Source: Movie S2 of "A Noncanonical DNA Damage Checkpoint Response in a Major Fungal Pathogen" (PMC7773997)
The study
The authors compare how two budding yeasts, Candida glabrata (a haploid human commensal and opportunistic pathogen) and Saccharomyces cerevisiae, respond to DNA damage, looking at the checkpoint kinase Rad53, cell cycle progression, survival and gene expression.

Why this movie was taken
To follow individual C. glabrata cells under DNA damage. Exponentially growing cells (reference strain ATCC 2001) were placed under a sealed coverslip on a pad of YPD medium with 1% low-melting-point agarose containing 0.03% methyl methanesulfonate (MMS), a DNA alkylating agent. A companion movie, Movie S1, shows cells without MMS. The cells carry a plasmid expressing NLS-RFP, a red fluorescent protein targeted to the nucleus; red marks nuclei, overlaid on a grey transmitted-light image of the cells. Single panel, room temperature, one frame every 10 min for about 6 h (36 frames). No clock is printed. Scale bar 10 µm.

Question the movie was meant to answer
What do the cells and their nuclei do over several hours in the presence of MMS?

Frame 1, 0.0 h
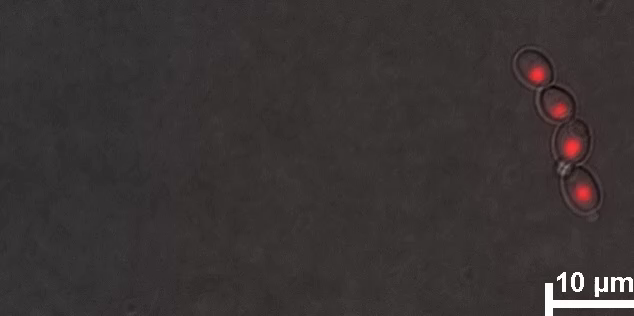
These are *Candida glabrata* cells, haploid budding yeast. Each mother normally grows a bud, copies its DNA, passes one nucleus through the bud neck in a closed mitosis, and then separates from its daughter. NLS-RFP is imported through the nuclear pores and held inside the nuclear envelope, so it reports where each nucleus is, when it divides, and whether the nucleus still retains its contents.

MMS methylates DNA bases, and the unrepaired lesions stall replication forks. In *S. cerevisiae* this activates Mec1 and Rad53, which slow S phase and hold back mitosis, typically leaving large-budded cells with an undivided nucleus. The movie tests whether *C. glabrata* also stops, or instead keeps budding and segregating damaged chromosomes.

At the start, four smooth oval cells remain attached end to end, probably recent relatives that have not separated. Each has one compact NLS-RFP focus and little cytoplasmic signal, so nuclear import and the envelope appear intact. No nucleus is stretched across a neck, so none is caught in anaphase. Small knobs beside the junction of the last two cells and at the free end of the last could be emerging buds, but a single frame cannot distinguish them from debris. No damage response is visible yet.

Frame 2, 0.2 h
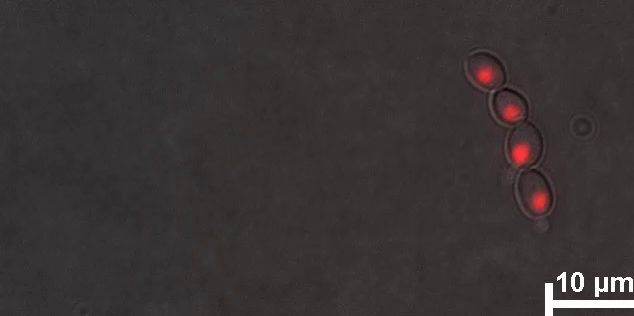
The two cells at one end of the chain now look as if they are budding and positioning their nuclei for a later division. The knob at the end cell's free pole is larger and rounder, and its nucleus has moved from mid-cell toward that pole. In its neighbour, the nucleus has shifted toward the side bearing the other knob, now fainter and probably out of focus. This makes buds more likely than debris, although the second remains uncertain.

In *S. cerevisiae*, polarised actin delivers membrane and wall material to the bud, while cytoplasmic microtubules draw the nucleus toward the neck. The same machinery probably acts here. The other two cells show no clear bud.

All four nuclei remain single and compact, with NLS-RFP retained. Budding after 10 min does not show that the cells have evaded a checkpoint: bud emergence can proceed while damaged DNA slows replication. The whole chain's displacement is drift.

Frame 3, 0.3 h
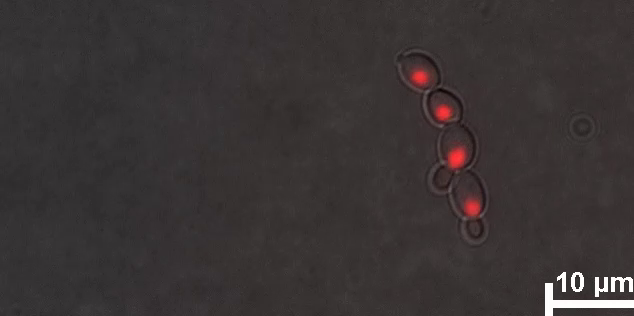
The two cells at one end of the chain are now clearly budding, and each is holding its nucleus near the bud neck. Both knobs are walled, rounded buds, which settles the earlier doubt about the second one. Polarised secretion and wall building are therefore still working in MMS, although sharper focus probably exaggerates how much the buds grew in 10 min.

The end cell's nucleus has moved right up to its neck. Its neighbour's nucleus lies against the bud-bearing pole and is slightly elongated, probably because cytoplasmic microtubules are pulling on the spindle pole body. Neither bud contains NLS-RFP, so no nucleus has crossed a neck and this is not yet anaphase.

In *S. cerevisiae*, a nucleus waits at the neck both in a normal cycle before anaphase and during a Rad53-dependent delay, so this position cannot yet distinguish the two. The cell at the chain's other free end has a slight point at its free pole, which may be a bud site beginning to push out. Its inner neighbour has no visible bud, and both keep single compact nuclei.

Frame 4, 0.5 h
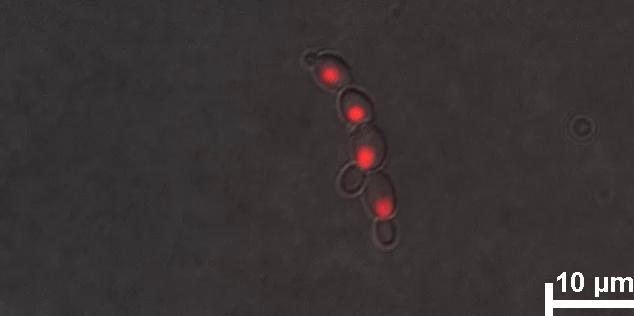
All four cells now seem to have entered a budding cycle, so 30 min of imaging on MMS has not blocked bud emergence. The cell at the chain's other free end has put out a small round bud; the slight point there at 0.3 h was probably its beginning. Its inner neighbour shows a tiny bump at the junction with the next cell, and its nucleus sits toward that pole, but this bud is still tentative. In *S. cerevisiae*, G1 damage can delay Start by lowering G1 cyclin expression. Any such delay here was short, or these cells had already committed.

The two older buds have enlarged, most clearly the lateral one, yet both mothers keep a single nucleus at the neck and both buds lack NLS-RFP. Bud growth is continuing without nuclear division. A normal S/G2 interval could still explain this; a persistent undivided nucleus would favour checkpoint delay.

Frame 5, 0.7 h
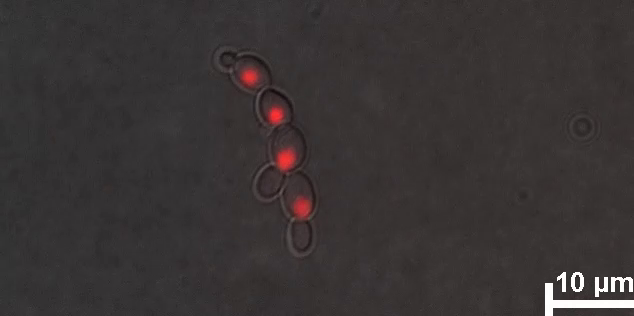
The cells are still putting new material into their buds while all four nuclei stay undivided. The youngest bud, at the chain's free end, has become a distinct rounded bud, and the two older buds are modestly longer, now well over half their mothers' length. Secretion and wall synthesis therefore continue 40 min into imaging on MMS.

The two mothers with large buds still hold one compact nucleus at the neck, and neither bud contains NLS-RFP. The lateral bud's mother has its nucleus pressed toward that neck, probably by microtubule pulling, but it has not entered the bud. In the cell with the youngest bud, the nucleus remains near mid-cell, as expected early in budding. The inner cell's tiny bump has not clearly grown, so its bud remains tentative.

Growth and nuclear division are now further out of step in the older pair, which fits slowed replication or a Rad53-dependent delay, but at room temperature an ordinary S/G2 could last this long.

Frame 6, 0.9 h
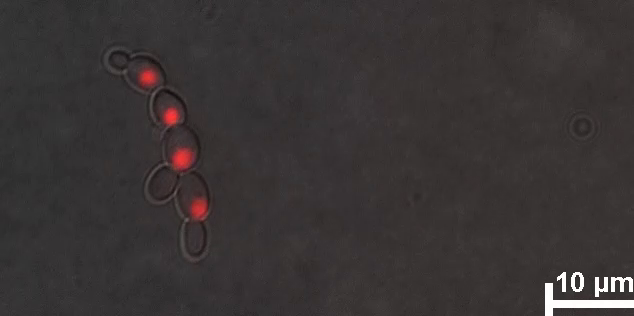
The older two cells remain in the same state, with bud growth continuing slowly and no nuclear division. The lateral bud and the end bud are each slightly larger, and the youngest bud at the opposite end has also grown a little, so secretion and wall building are still running about 50 min into imaging. Each large-budded mother keeps one rounded nucleus beside its neck. The end cell's nucleus sits slightly to one side of the neck rather than squarely in it, which fits a nucleus tethered and shifting on cytoplasmic microtubules, not one being driven through by an elongating anaphase spindle.

No bud contains NLS-RFP, and the signal stays compact in all four nuclei, so there is no sign of envelope rupture. The inner cell's bump remains faint and hardly changed, leaving its budding unconfirmed. Another 10 min without anaphase modestly strengthens the case for delay in the older pair, probably from stalled replication or checkpoint restraint, but does not separate these from a slow normal cycle.

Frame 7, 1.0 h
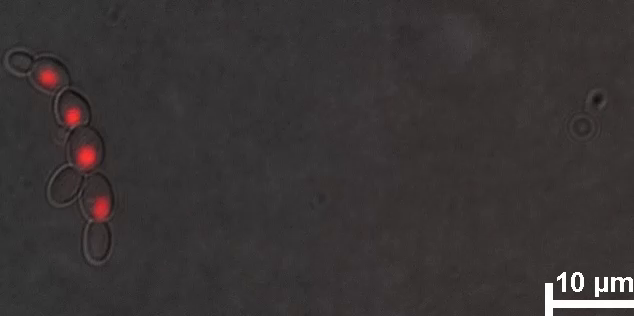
The inner cell now appears to be budding as well: the bump at its junction with the next cell has become a faint but rounded outline, beside the pole where its nucleus sits. That makes all four cells likely budded, so after an hour on MMS neither bud initiation nor polarised wall growth has been blocked. The youngest bud at the chain's free end is also longer, while the two oldest have grown only slightly.

Nuclear division still has not followed. The two large-budded mothers each keep one NLS-RFP mass on their own side of the neck, and their buds remain empty. The end cell's nucleus is slightly oval and better aligned with its neck, while the lateral bud's mother has its nucleus rounded and slightly back from the pole. These small shifts fit microtubule tugging, or nuclear tilt, rather than anaphase. The longer wait makes replication slowing or checkpoint restraint more plausible, but a slow cycle at room temperature is not yet excluded.

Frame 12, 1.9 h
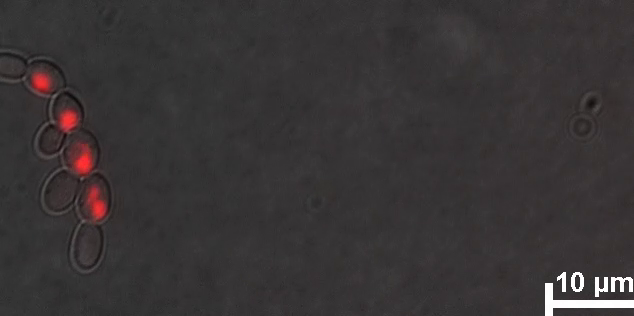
The two oldest budded cells now look held before nuclear division, and their nuclei are changing shape inside the mothers. The lateral bud's mother changed first: from about 1.2 h its NLS-RFP mass extended away from the neck, then became uneven and lobed. The end cell followed, oval by 1.5 h and drawn out from 1.7 h, and now has a bright lobe near the neck joined to a dimmer one behind.

Both buds approach mother size yet lack NLS-RFP, so no nucleus has been delivered to a daughter. In the companion movie without MMS, nuclei separate about 40–70 min after a bud appears and stay round until they stretch through the neck; these two buds have been empty for at least 1.9 h. In *S. cerevisiae*, membrane synthesis continues during mitotic delay and the nuclear envelope flares beside the nucleolus (PMC10298490); something similar is probable here. Anaphase along a misaligned spindle within the mother is possible, but the first nucleus's fluctuating lobes argue against clean separation.

The inner cell's tentative bud is now unmistakable and well grown. Its nucleus and that of the other younger budded cell remain compact. Bud growth without division now favours replication or checkpoint delay, though Rad53 activity itself is not visible.

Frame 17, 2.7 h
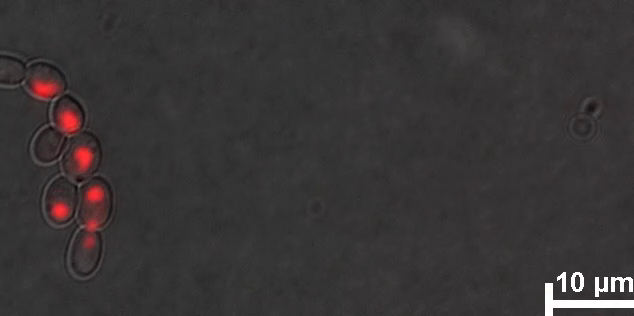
The two oldest budded cells have gone into anaphase despite the continuing MMS, so their hold was a delay and not a lasting arrest. The lateral bud's mother went first: its lobed nucleus stretched through the neck at 2.2 h, and by 2.4 h the mother and bud each held a separate NLS-RFP mass, the bud's lying near its far pole. The end cell followed, reaching its neck at 2.4 h and entering the bud at 2.6 h. It now has signal at the mother's far end, at the neck and dimly in the bud, so it is probably still elongating or resolving its nuclear bridge.

Spindle elongation after cohesin cleavage probably drives this, within an intact envelope. The cells may have repaired enough damage, adapted, or restrained mitosis only weakly; NLS-RFP cannot show whether the chromosomes separated intact.

The two younger budded cells remain undivided. The inner one's bud has grown further, and the free-end cell's nucleus has broadened, perhaps repeating the shape change seen in the older pair.

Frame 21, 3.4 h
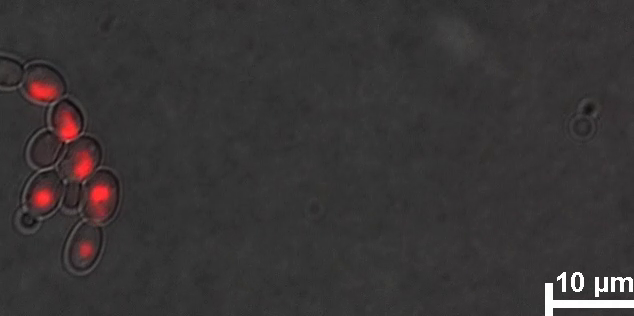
The oldest mother–daughter pair has left mitosis and begun another budding cycle in MMS. The daughter's nucleus returned from the far pole to mid-cell by 2.9 h, as expected once the spindle disassembles, and a bud appeared at that pole by 3.1 h. The mother's new bud, hinted at near its junction with the end cell at 2.9 h, now wedges between its neighbours. Both new buds lack NLS-RFP. The daughter budded within about 40 min of nuclear separation, much as daughters do in the companion movie without MMS. Damage has not imposed a long G1 block, although budding cannot show that DNA replication is proceeding.

The end cell has apparently finished nuclear division, but very unequally. The mass at its neck shrank at 3.1 h and the mother's nucleus then enlarged, so most of the stretched nucleus probably drew back into the mother. The daughter's compact, central nucleus holds only about a fifth of the pair's NLS-RFP, against 43–46% in the oldest pair and 34–55% in the companion movie. It stays this small over several frames, so focus is an unlikely cause. Entangled or unreplicated chromosomes could do this, although NLS-RFP reports nuclear contents and not DNA.

The two younger budded cells stay undivided, with broad or elongated nuclei and empty buds, so their delay continues.

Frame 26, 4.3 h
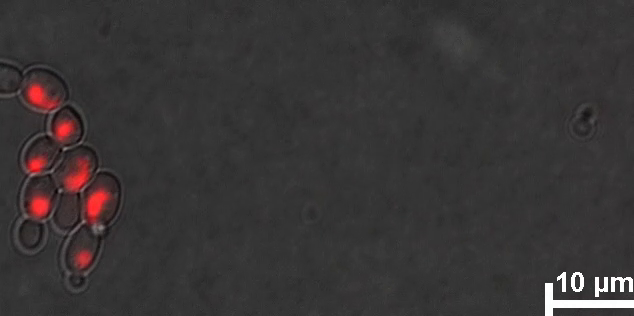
The inner budded cell has now divided its nucleus after a hold of nearly three hours from bud emergence, a third case of delay ending in division under MMS. Its bud lacked NLS-RFP at 3.8 h but held a separate nucleus at 3.9 h, which reached the far pole by 4.1 h while the mother's nucleus rounded up. Such a long wait and quick transfer fit switch-like cohesin cleavage and spindle elongation, but do not show that damage was repaired.

The end cell had a brief crisis. At 3.8 h its NLS-RFP spread through most of the cell while the cell darkened and tightened; by 3.9 h the signal was back in a nucleus and the cell looked normal. Its total signal hardly changed and its neighbours kept compact nuclei, so the contents probably leaked from the nucleus, stayed in the cell and were reimported. A transient envelope rupture or a loss of turgor could cause this; one frame cannot separate them. The knob at its old neck, visible from 3.6 h, may be a bud, and its daughter has budded at the far pole.

The free-end cell remains undivided despite budding earlier, with a broad nucleus and an empty bud, so delay length varies between cells. The oldest pair's second buds have enlarged without NLS-RFP, and both nuclei lie near the necks.

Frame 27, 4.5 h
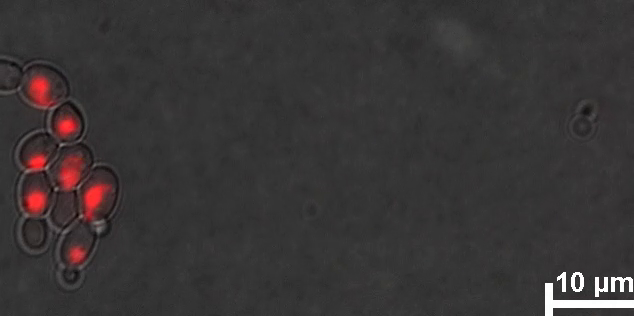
The end cell now seems to have started a second budding cycle, as its daughter already had. The small bump at its old neck has grown into a rounder knob, which makes a new bud the likely reading. Its NLS-RFP mass has drawn out a narrow taper toward the old neck, but the taper ends beside the knob and not in it. The lobe that drew back there after the unequal division probably explains it better than cytoplasmic microtubules capturing the new bud site. The daughter's own bud has hardly changed.

No nucleus has divided in this interval. In the oldest pair, both second buds remain empty. The daughter's nucleus is still compact near its neck, while the mother's has a bright lobe at the neck and a dimmer one behind, resembling the shape it took before its first division. A second pre-anaphase delay is possible, but it is too early to call.

The free-end cell remains undivided, its nucleus trailing a dim extension away from the empty bud. The recently divided inner pair keep compact nuclei and show no clear new buds.

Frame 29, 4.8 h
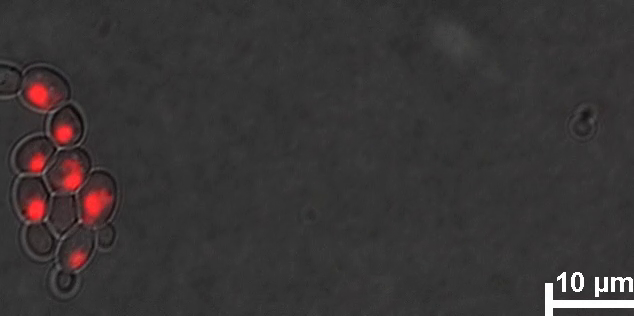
The end cell and its daughter are both building new buds, so a second cycle is under way in both despite MMS. The knob at the end cell's old neck is now a distinct walled bud, and the daughter's bud has clearly enlarged. Both lack NLS-RFP, as expected this early. The end cell's nuclear taper has shortened and dimmed while a lobe has formed on the other side; its nucleus is now the largest in the group.

In the oldest pair, the mother's nucleus rounded up away from the neck at 4.6 h, then became lobed again with a dim curved extension. These reversible changes, with its bud still empty about 1.7 h after emergence, strengthen the case for a second pre-anaphase delay. Its daughter keeps a compact nucleus pressed toward the neck beside a somewhat larger, empty bud.

The free-end cell is still undivided. The inner pair's nuclei remain compact, without clear new buds.

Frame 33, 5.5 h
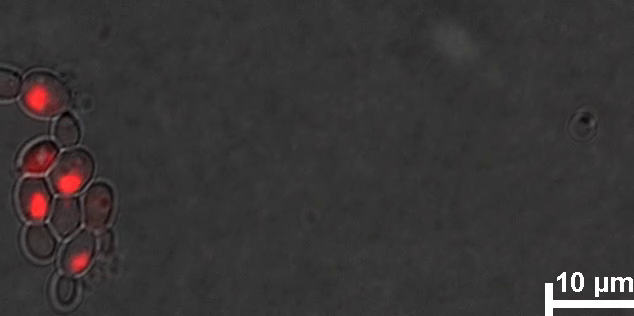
Some cells that had divided in MMS are now dying, so completing mitosis did not mean recovery. Between 5.0 and 5.1 h the end cell abruptly lost about five-sixths of its NLS-RFP and shrank, with material spilled beside its collapsed-looking new bud. Its wall and membrane probably gave way at the growing bud, letting turgor expel the contents. A faint residue then stayed steady and spread through the cell, so the breach was incomplete or resealed. In *S. cerevisiae* with damaged telomeres, long G2/M holds often end in missegregation and death, sometimes with bud lysis (PMC13726689); this cell's unequal division fits that course.

Between 5.3 and 5.5 h the inner cell lost over 90% of its signal and shrank, with debris near its junction with the free-end cell. In the same interval its daughter's NLS-RFP spread through the cell with little loss in total, and the cell darkened. The nuclear envelope or import has probably failed while the plasma membrane still holds. No cell dies in the companion movie without MMS, which makes damage the likelier cause than light, if illumination was the same; mechanical rupture could contribute.

Other cells remain active. The end cell's daughter keeps its nucleus. The oldest mother's nucleus has compacted at the neck, with a faint trace beyond it, possibly an early entry. Its daughter and the free-end cell remain undivided.

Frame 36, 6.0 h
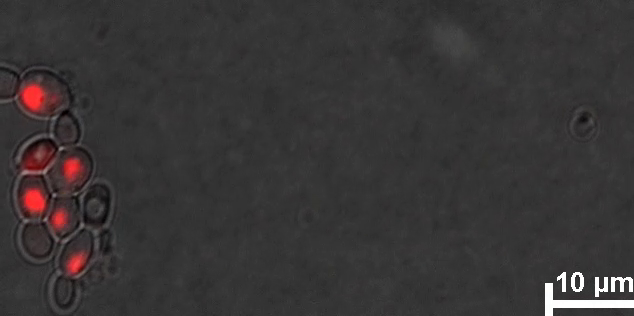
The oldest mother has completed a second nuclear division in MMS, so the delay has again ended in mitosis. Its nucleus drew into a taper at the neck by 5.8 h. By 6.0 h, two separate NLS-RFP masses lay well apart, one in the mother and one in the bud, each smaller than the parent nucleus, the bud's holding about 40% of the pair's signal. Rapid spindle elongation after about 3 h with a bud fits late anaphase release; its first bud had waited at least 2.2 h. Whether the DNA was repaired or the cell adapted remains hidden.

The end cell kept its faint, diffuse NLS-RFP until 5.8 h, then lost it, shrank further and darkened around a round inner body, possibly a vacuole, so its final barrier probably failed only now. The inner cell's daughter still holds diffuse signal, suggesting nuclear failure with its plasma membrane largely intact.

The oldest daughter, the end cell's daughter and the free-end cell remain undivided; the free-end cell's nucleus has shifted toward its neck, with a dim lobe behind. Delay, division and death thus coexist among close relatives.

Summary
These *C. glabrata* cells kept building buds in MMS, but nuclear division lagged far behind. Polarised secretion enlarges the bud while the nucleus waits at the neck; a spindle then normally carries about half of it through in closed mitosis. Lesions that stall replication can hold back that second step without stopping the first.

By 1.0 h all four cells probably had buds, each mother keeping one NLS-RFP-filled nucleus. By 1.9 h the two oldest buds approached mother size but were empty, and their mothers' nuclei had become lobed. The oldest mother divided its nucleus at 2.2–2.4 h, the end cell by 3.4 h but very unequally, and the inner cell at 3.9 h. The first two pairs then rebudded.

At 3.8 h the end cell's NLS-RFP briefly spread through the cell and recovered. At 5.1 h it lost most of its signal and shrank. By 5.5 h the inner cell had emptied and its daughter's signal was diffuse. By 6.0 h the oldest mother had divided again, while the free-end cell had stayed undivided for about 5.5 h after budding.

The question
The movie answers largely. In MMS, cells bud, hold an undivided nucleus for roughly 2–3 h or longer, and often then divide and rebud; some later lose nuclear retention or lyse. In Movie S1, without MMS, nuclei separate about 40–70 min after a bud appears and no cell dies, so the hold and the deaths are abnormal. Rebudding after division took about 40 min in the oldest daughter, as in Movie S1, so the delay falls mainly between budding and nuclear division. The block is neither complete nor uniformly lasting.

The movie cannot show whether Rad53 is active, whether DNA was repaired, or whether chromosomes segregated intact. Four related founders here, and one small family in Movie S1, are few. Part of the free-end cell's bud lies outside the field, so a nucleus there could be missed.

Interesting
1. Nuclei became lobed before division, and the oldest mother's changed shape reversibly in its second cycle (4.5–4.8 h); nuclei in Movie S1 stay round until they stretch through the neck. Envelope growth during delay, or spindle forces on an undivided genome, could cause this. I am fairly sure of the shapes, not the cause. Nucleolar, envelope and tubulin markers with z-stacks would separate these.

2. The end cell's division gave its daughter only about a fifth of the NLS-RFP (34–55% in Movie S1), apparently because the stretched nucleus drew back into the mother. That mother leaked at 3.8 h and burst at 5.1 h, while the small-nucleus daughter survived to 6.0 h. In *S. cerevisiae*, long damage-induced holds often lead to missegregation and death (PMC13726689). But the inner pair divided almost evenly and both failed by 5.5 h, so unequal division is not the only route. This is tentative, from two divisions. Tagged histone and Rad52 in tracked lineages would test it.

3. Loss of nuclear retention and loss of the cell's contents are separate steps. The inner daughter's NLS-RFP spread with little loss, and the end cell did the same reversibly at 3.8 h and kept about a sixth of its signal from 5.1 to 5.8 h. I am moderately sure of this. Envelope rupture, failed import or turgor collapse could explain the spread; a nucleoporin marker plus propidium iodide would distinguish them.

